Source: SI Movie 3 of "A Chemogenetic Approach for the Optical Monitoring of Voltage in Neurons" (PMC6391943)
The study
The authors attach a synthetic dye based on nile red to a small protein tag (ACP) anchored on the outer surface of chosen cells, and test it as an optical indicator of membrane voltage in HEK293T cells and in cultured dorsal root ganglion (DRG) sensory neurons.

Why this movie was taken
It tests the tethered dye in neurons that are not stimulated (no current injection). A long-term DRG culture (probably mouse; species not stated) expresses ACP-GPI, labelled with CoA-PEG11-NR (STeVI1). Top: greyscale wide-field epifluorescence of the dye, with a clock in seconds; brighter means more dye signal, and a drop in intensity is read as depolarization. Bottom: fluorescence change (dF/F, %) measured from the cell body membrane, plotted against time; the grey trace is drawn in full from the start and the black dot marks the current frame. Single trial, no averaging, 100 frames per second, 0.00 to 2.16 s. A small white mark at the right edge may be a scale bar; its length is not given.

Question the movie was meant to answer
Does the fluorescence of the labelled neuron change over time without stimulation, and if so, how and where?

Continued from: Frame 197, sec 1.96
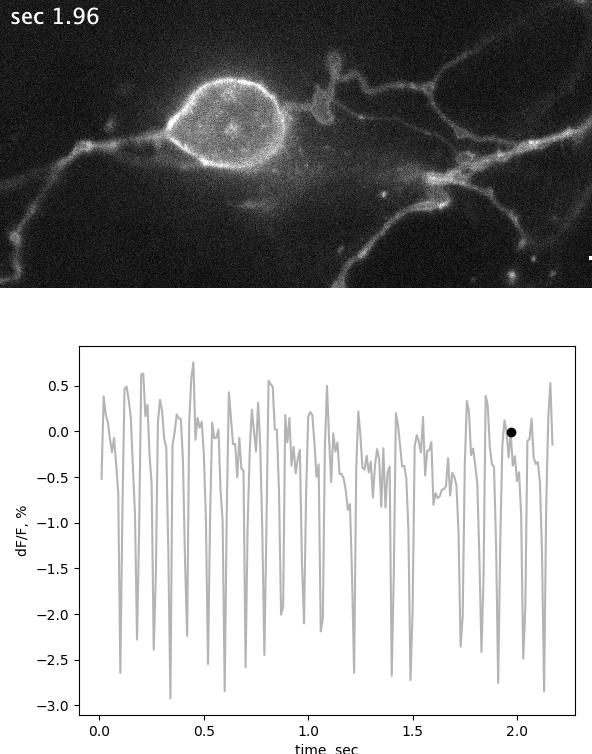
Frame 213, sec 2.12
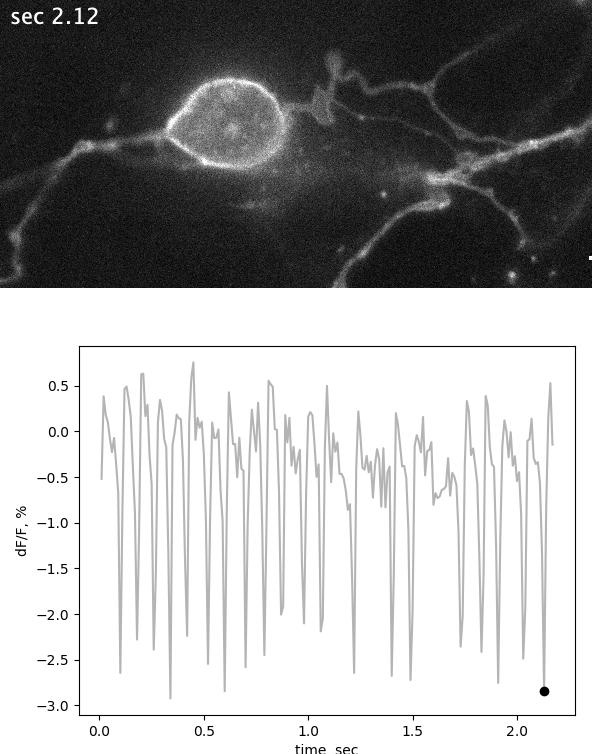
The neuron keeps firing without stimulation and adds two spikes, the nineteenth near 2.02 s (about −2.5%) and the twentieth, caught here at its trough (about −2.85%). The intervals are about 120 and 100 ms, so the return to 80–100 ms I described was slightly too tidy: pacing has resumed, but a little slower than the opening 80 ms beat.

The last trough is among the deepest so far, so spikes show no clear decline after twenty in about two seconds. Enough sodium channels must therefore recover between spikes; in rat and mouse nociceptors, Nav1.8 is particularly important for such repetitive firing [PMC13694097], but it is not identified here.

The two approaches differ. Before spike nineteen the soma signal slides unevenly from near zero to about −0.5% over some 30–40 ms; before spike twenty it holds near −0.3% for about 20 ms, then falls with increasing speed. Both then pass about −0.9% or beyond in the sample before the trough, deeper than the silent plateau near −0.65%. Spikes and plateau therefore remain compatible with one threshold lying between them, and 10 ms samples cannot place it more exactly.

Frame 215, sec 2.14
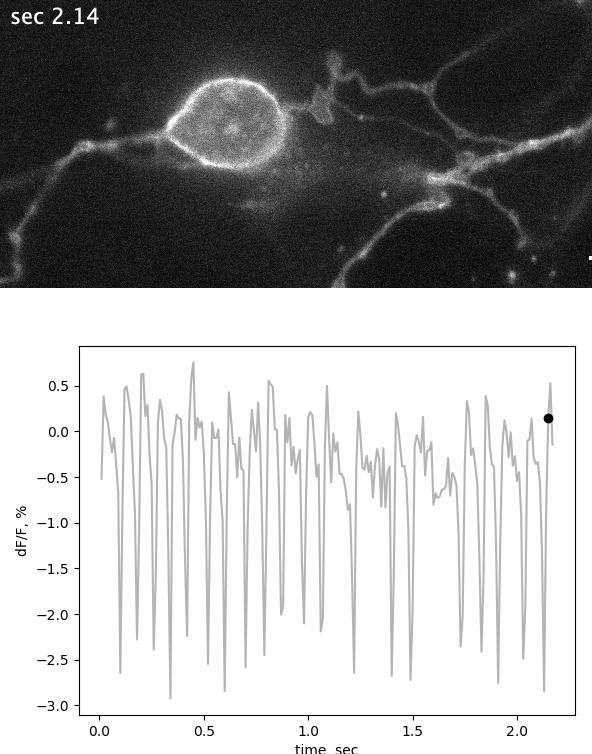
The neuron repolarizes after its twentieth spike, with the fast phase first: the soma membrane signal jumps from −2.85% to about −0.8% in one 10 ms sample, then reaches about +0.15% here. Potassium current and sodium channel inactivation probably drive this, as before. The membrane has passed its pre-spike level of about −0.3% by nearly 0.5%, again in the direction of an afterhyperpolarization.

Repolarization this complete after twenty spikes shows no sign of failing potassium current or cumulative depolarization. It should also help sodium channels recover for another spike.

The unstimulated cell fires repeatedly with occasional pauses, and its processes carry the spikes too. The process at each pole dims with every one of the twenty, by about 3% at the tapered pole and 4–5% at the opposite pole on average, and the bundle beyond dims by about 2.4%. The separate neurites below the bundle average almost no change. The processes reach their troughs in nearly every case in the same 10 ms sample as the soma, so the recording shows where the spikes are present but not where they start.

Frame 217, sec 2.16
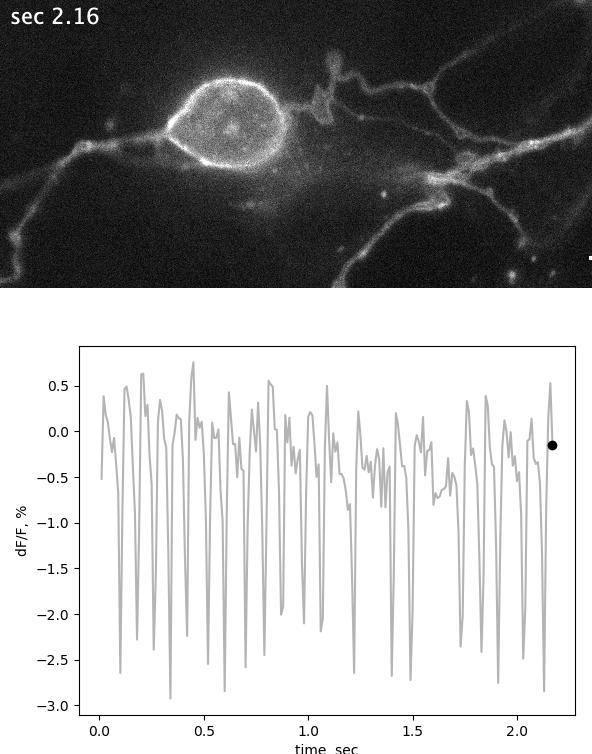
The neuron is between spikes as the recording ends: the soma membrane signal peaks at about +0.5% at 2.15 s, then falls to about −0.15%, close to its level before the twentieth spike. This fits a brief afterhyperpolarization that fades as potassium channels close, perhaps helped by a returning inward current. That last step may be partly noise, because the processes do not share it. However, most of the twenty spikes are followed by a peak within roughly 20–40 ms. On average the soma then sits about 0.3% above its pre-spike level, and the processes rebound by a similar share of their spike, so I now trust a short afterhyperpolarization more than I did after the fourth spike. This last rebound is as large as many early ones, so repolarization has not weakened with repeated firing.

The unstimulated neuron's fluorescence therefore does change: its soma membrane and processes report twenty spikes, mostly 80–120 ms apart, with three longer pauses. An intrinsic pacemaker remains the likely source, but synaptic or other input was not excluded.

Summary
A cultured DRG sensory neuron carries a tethered nile red dye on its outer membrane, and brief falls in fluorescence report action potentials. With no current injected, the neuron fires twenty times in 2.16 s. The first twelve spikes (about 0.09 to 1.05 s) come every 80–110 ms. Spikes thirteen (1.21 s), fourteen (1.39 s) and sixteen (1.72 s) follow longer waits of about 160, 180 and 240 ms, then firing resumes at 80–120 ms intervals.

Sodium channels probably drive each rapid depolarization, and inactivation plus potassium current restore the membrane within about 20 ms. On average a rebound of about 0.3% follows, which suggests an afterhyperpolarization. A small net inward current may then return the membrane to threshold. Spike dips stay at about 2.0–2.9% to the end, so excitability does not visibly run down. An intrinsic pacemaker is likely, but outside input was not excluded.

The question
Yes, fluorescence changes without stimulation: it drops repeatedly and recovers, as expected for spontaneous spikes. The dot sits in troughs at 0.69 s (−2.6%), 1.21 s (−2.65%), 1.39 s and 2.12 s, recovery follows at 0.71, 1.23 and 2.14 s, and 1.69 s shows a pause.

The plotted trace covers only the soma membrane, but the images show the same spikes along the cell's processes. The processes at both poles dim with every spike, by about 3% and 4–5% on average, and the neurite bundle beyond by about 2.4%. Separate neurites below the bundle, probably from another cell, stay flat. That contrast argues against lamp flicker, and the steady cell shape argues against movement. Soma and processes change within the same 10 ms exposures, so the initiation site and direction of spread remain unknown.

Reading the dips as voltage rests on the dye's calibration. At the reported 5.5% per 100 mV [PMC6739974], a dip of 2.5% would be roughly 45 mV, probably an underestimate because of exposure averaging and out-of-focus dye. The soma's between-spike signal also sinks by about 0.5% over the movie. The processes do not share this, so it is more likely bleaching or focus at the soma than lasting depolarization.

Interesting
1. The neuron's pauses last roughly two or three normal cycles, as if an ongoing rhythm skipped beats. With only three pauses, I have low to moderate confidence. Longer recordings with interval statistics, under synaptic blockers, would separate a skipping pacemaker from irregular input.

2. The soma sits near −0.6 to −0.7% for about 50 ms from 1.59 s without firing. The processes dim over the same period and the neighbouring neurites do not, so I am fairly sure the depolarization is real. Potassium current such as Kv7, or partial sodium channel inactivation, may hold the cell just below threshold, but the mechanism is a guess. Simultaneous patch clamp with Kv7 or persistent sodium blockers would test it.

3. No spike fits within one 10 ms exposure: the deepest sample holds only about 40–70% of each dip. The dye responds in about 2 ms [PMC6739974], so the depolarization around each spike probably lasts about 10 ms or more, as in a broad nociceptor-type spike. Confidence is moderate for the width but low for the cell type, since part of it may be the approach to threshold. Kilohertz imaging with patch clamp, Nav1.8 block and nociceptor markers would decide.

